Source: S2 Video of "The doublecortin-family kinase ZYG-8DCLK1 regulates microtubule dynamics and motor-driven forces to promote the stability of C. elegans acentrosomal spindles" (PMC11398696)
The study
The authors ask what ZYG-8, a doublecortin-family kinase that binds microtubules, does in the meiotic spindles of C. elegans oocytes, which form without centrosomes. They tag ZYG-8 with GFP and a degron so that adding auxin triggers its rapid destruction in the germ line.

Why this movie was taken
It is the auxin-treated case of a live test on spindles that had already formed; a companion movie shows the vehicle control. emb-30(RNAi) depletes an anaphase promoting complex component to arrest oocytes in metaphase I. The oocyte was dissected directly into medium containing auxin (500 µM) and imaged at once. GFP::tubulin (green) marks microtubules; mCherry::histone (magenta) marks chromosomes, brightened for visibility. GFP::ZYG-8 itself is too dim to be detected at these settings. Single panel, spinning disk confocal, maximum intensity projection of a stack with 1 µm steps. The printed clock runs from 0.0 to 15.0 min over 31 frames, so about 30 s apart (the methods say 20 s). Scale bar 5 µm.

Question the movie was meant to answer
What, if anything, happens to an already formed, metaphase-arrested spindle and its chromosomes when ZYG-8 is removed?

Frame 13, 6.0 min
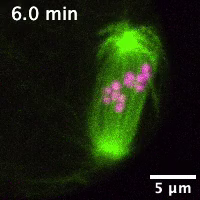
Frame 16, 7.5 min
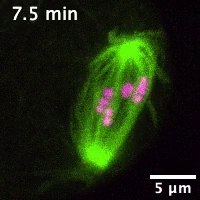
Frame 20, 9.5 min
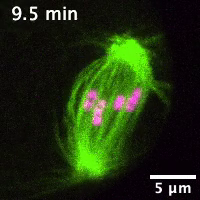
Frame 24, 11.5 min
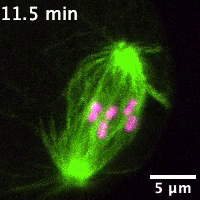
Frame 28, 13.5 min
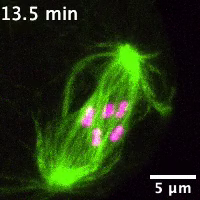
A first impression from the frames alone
Splayed free-ended bundles are about one half-spindle long, as if pole-to-pole bundles part at the equator. Seen: by 15 min the stout free bundle beside the brighter pole and the spray beside the dimmer pole each measure very roughly 7.5-8 µm by eye, close to half the 15.3 µm pole spacing. Their tips end near the level of the chromosomes. At 11.5 min the brighter-pole bundle was about 7 µm against a half-spindle of about 6.4 µm. The first bundle to lose continuity (5-5.5 min) also did so beside the bivalents. Inference: the weak point may be the central antiparallel overlap, so that bundles unzip there and each half stays anchored to its pole and swings out. This is more specific than general loss of lateral bundling, and it would release elongation. New outward growth is an alternative. The sample is a few bundles in projection.

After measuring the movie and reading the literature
Splayed bundles only loosely match half-spindle length
After ZYG-8 is destroyed, loose microtubule bundles splay from both ends of the egg spindle; in this one egg three of four bundle groups are typically near half a spindle long, but individual readings vary widely, some lengthen outward and some stop at the cell edge, so a break at the spindle's middle is not shown.

No test that could prove a break at the equator could be run: the movie has no polarity marker, no crosslinker marker and no 3D. What follows concerns one oocyte with four bundle groups, plus one comparison oocyte (S4).

When ZYG-8 is destroyed in a metaphase-arrested oocyte, stout bundles splay from both poles. The first reader saw that they are about half a spindle long and proposed unzipping at the central overlap. The cited numbers hold: at 15 min 7.6 and 7.4 µm against a half-spindle of 7.66 µm. Three of the four bundle groups are typically within about 15% of half a spindle. A second, contrast-based tip test made the left-spray match better than my hand picks did (median 0.99-1.12, r 0.44-0.58). That counts for the reader.

The match is nonetheless loose. Only 26 of 49 hand readings fall within 15%, the range is 0.43-1.55, and the stout right-hand bundle does not track spindle length by either method (r -0.29 to 0.29). Bright-pole bundles are half as long in all 8 readings. The right-hand spur starts longer than half a spindle, past the midpoint, then shortens; the threshold test disputes frame 12 but supports frames 13, 15 and 16. The left spray lengthens over frames 17-22 by both methods, though its hand-picked extremes of 9.4 and 11.3 µm are faint and shrink under the threshold. Right-hand tips sit about 1 µm from the cell edge and end in a hook, so the cortex may set that length.

In S4, the other bipolar auxin spindle opened, a spur runs from 1.10 to about 2 half-spindles, 1 of 6 frames within 15%, with faint tips. Vehicle spindles S1 and S3 lack stout lasting free bundles. A vehicle monopole has free bundles of 9-10 µm with no opposing half.

One peripheral bundle kinks at the equator and may part by frame 12, but a faint arc links it at frame 15, and a similar S4 arch re-formed. Wild-type bundles are tiled short microtubules, so a half-spindle bundle is not an obvious fragment, though an overlap could still part.

The paper reports this splaying, marks it in Fig 3A and raises overlap disruption as a possibility. The nearest outside result, ZYG-9 removal, describes bundles that appear to terminate near the spindle centre and splay. Left as new is only a loose length match in one oocyte. Unzipping as main mechanism stays possible, about 20%, but is not supported by this movie.

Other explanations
1. Reader's: bundles unzip at the equatorial overlap and each half swings out (about 20% as main mechanism; about 35% that some bundle does part there). For: 3 of 4 groups typically near ratio 1; left r up to 0.58; the frame 9-12 kink and loss of an arm (1 event). Against: that event shows a linking arc at frame 15; in S4 a bowed bundle seems to lose an arm at frame 14 but is a continuous arch at frame 15; tips past the midpoint early; bright-pole bundles half as long, pointing outward (8 of 8 readings); left-spray lengthening. Tomography of wild-type spindles finds 90% of microtubules shorter than half a spindle and minus ends throughout, so a bundle is not an obvious pre-cut half; but bundles of short microtubules could still part at an overlap.
2. Growth of astral-like bundles from poles as dominant source (about 35%, overlaps the best explanation). For: left spray, S4 spur, GFP rise. Against: the right-hand spur leaves the spindle flank and is already long when first clear; slower turnover without ZYG-8 (FRAP, long-term depletion) does not measure growth.
3. Cortex sets the right-hand length (about 60%). For: edge gap 0.7-1.1 µm and hook. Against: cannot apply to the left spray, far from that edge.
4. Projection or z-tilt distorts lengths and fakes free ends: contributes, not excluded (arches).
5. Bundles as display or focus artefact: under 5%; they persist and appear in S4 and Fig 3A.

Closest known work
PMC9757581 (opened), nearest outside paper: after ZYG-9 removal from formed C. elegans oocyte spindles, midspindle bundles 'appeared to terminate near the center of the spindle and splay away from the chromosomes', quantified by linescan. Same: splaying, apparent central termination. Differs: other protein, spindles shorten, no free-bundle lengths in passages read.
PMC11398696 (source, opened): same splaying, same movie. What is left as new is only the length comparison, which is loose, from one oocyte, and not reproduced in S4.
PMC8225387 (opened): wild-type spindles are tiled short microtubules.
PMC10775986 (opened): crosslinkers resist bending in anaphase; ZYG-8 excludes SPD-1.
PMC8963883 (opened): SPD-1 absent from metaphase spindles (18/18), so the proposed SPD-1 test may be uninformative; dynein loss splays poles.
PMC13340844 (opened): ZYG-8 loss gives more bent mitotic astral microtubules.
PMC7924949 (abstract only): PRC1 removal partly disassembles bridging fibres.

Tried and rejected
Polar unwrapping with a half-spindle line: straight rays miss curved bundles. Ridge-pixel count outside the spindle: main 0 at first, 570-822 in the last six frames; S4 up to 268; vehicle S1 0-97, 0 after frame 25; shows presence, not length. Contrast-threshold tips: sensitive to threshold and sometimes fail on visible bundles (bright-pole bundle 1.1 µm at frame 25, 0.4 µm at frame 28; left 3.9 at frame 24), so used as a check only. Upper-left arc (9.3-10.3 µm, frames 26-30) excluded because it joins the dimmer-pole spray. S4 frame 29 tip is barely above background (15 against 14 grey levels), so its ratio of 2.00 is weak. S3 vehicle differs in stage. S6 contracts quickly, unusable for length. S5 vehicle monopole: two hand readings, 10.5 and 9.1 µm, correcting my earlier by-eye 5-9 µm; tips were still well above zero, and only one movie.

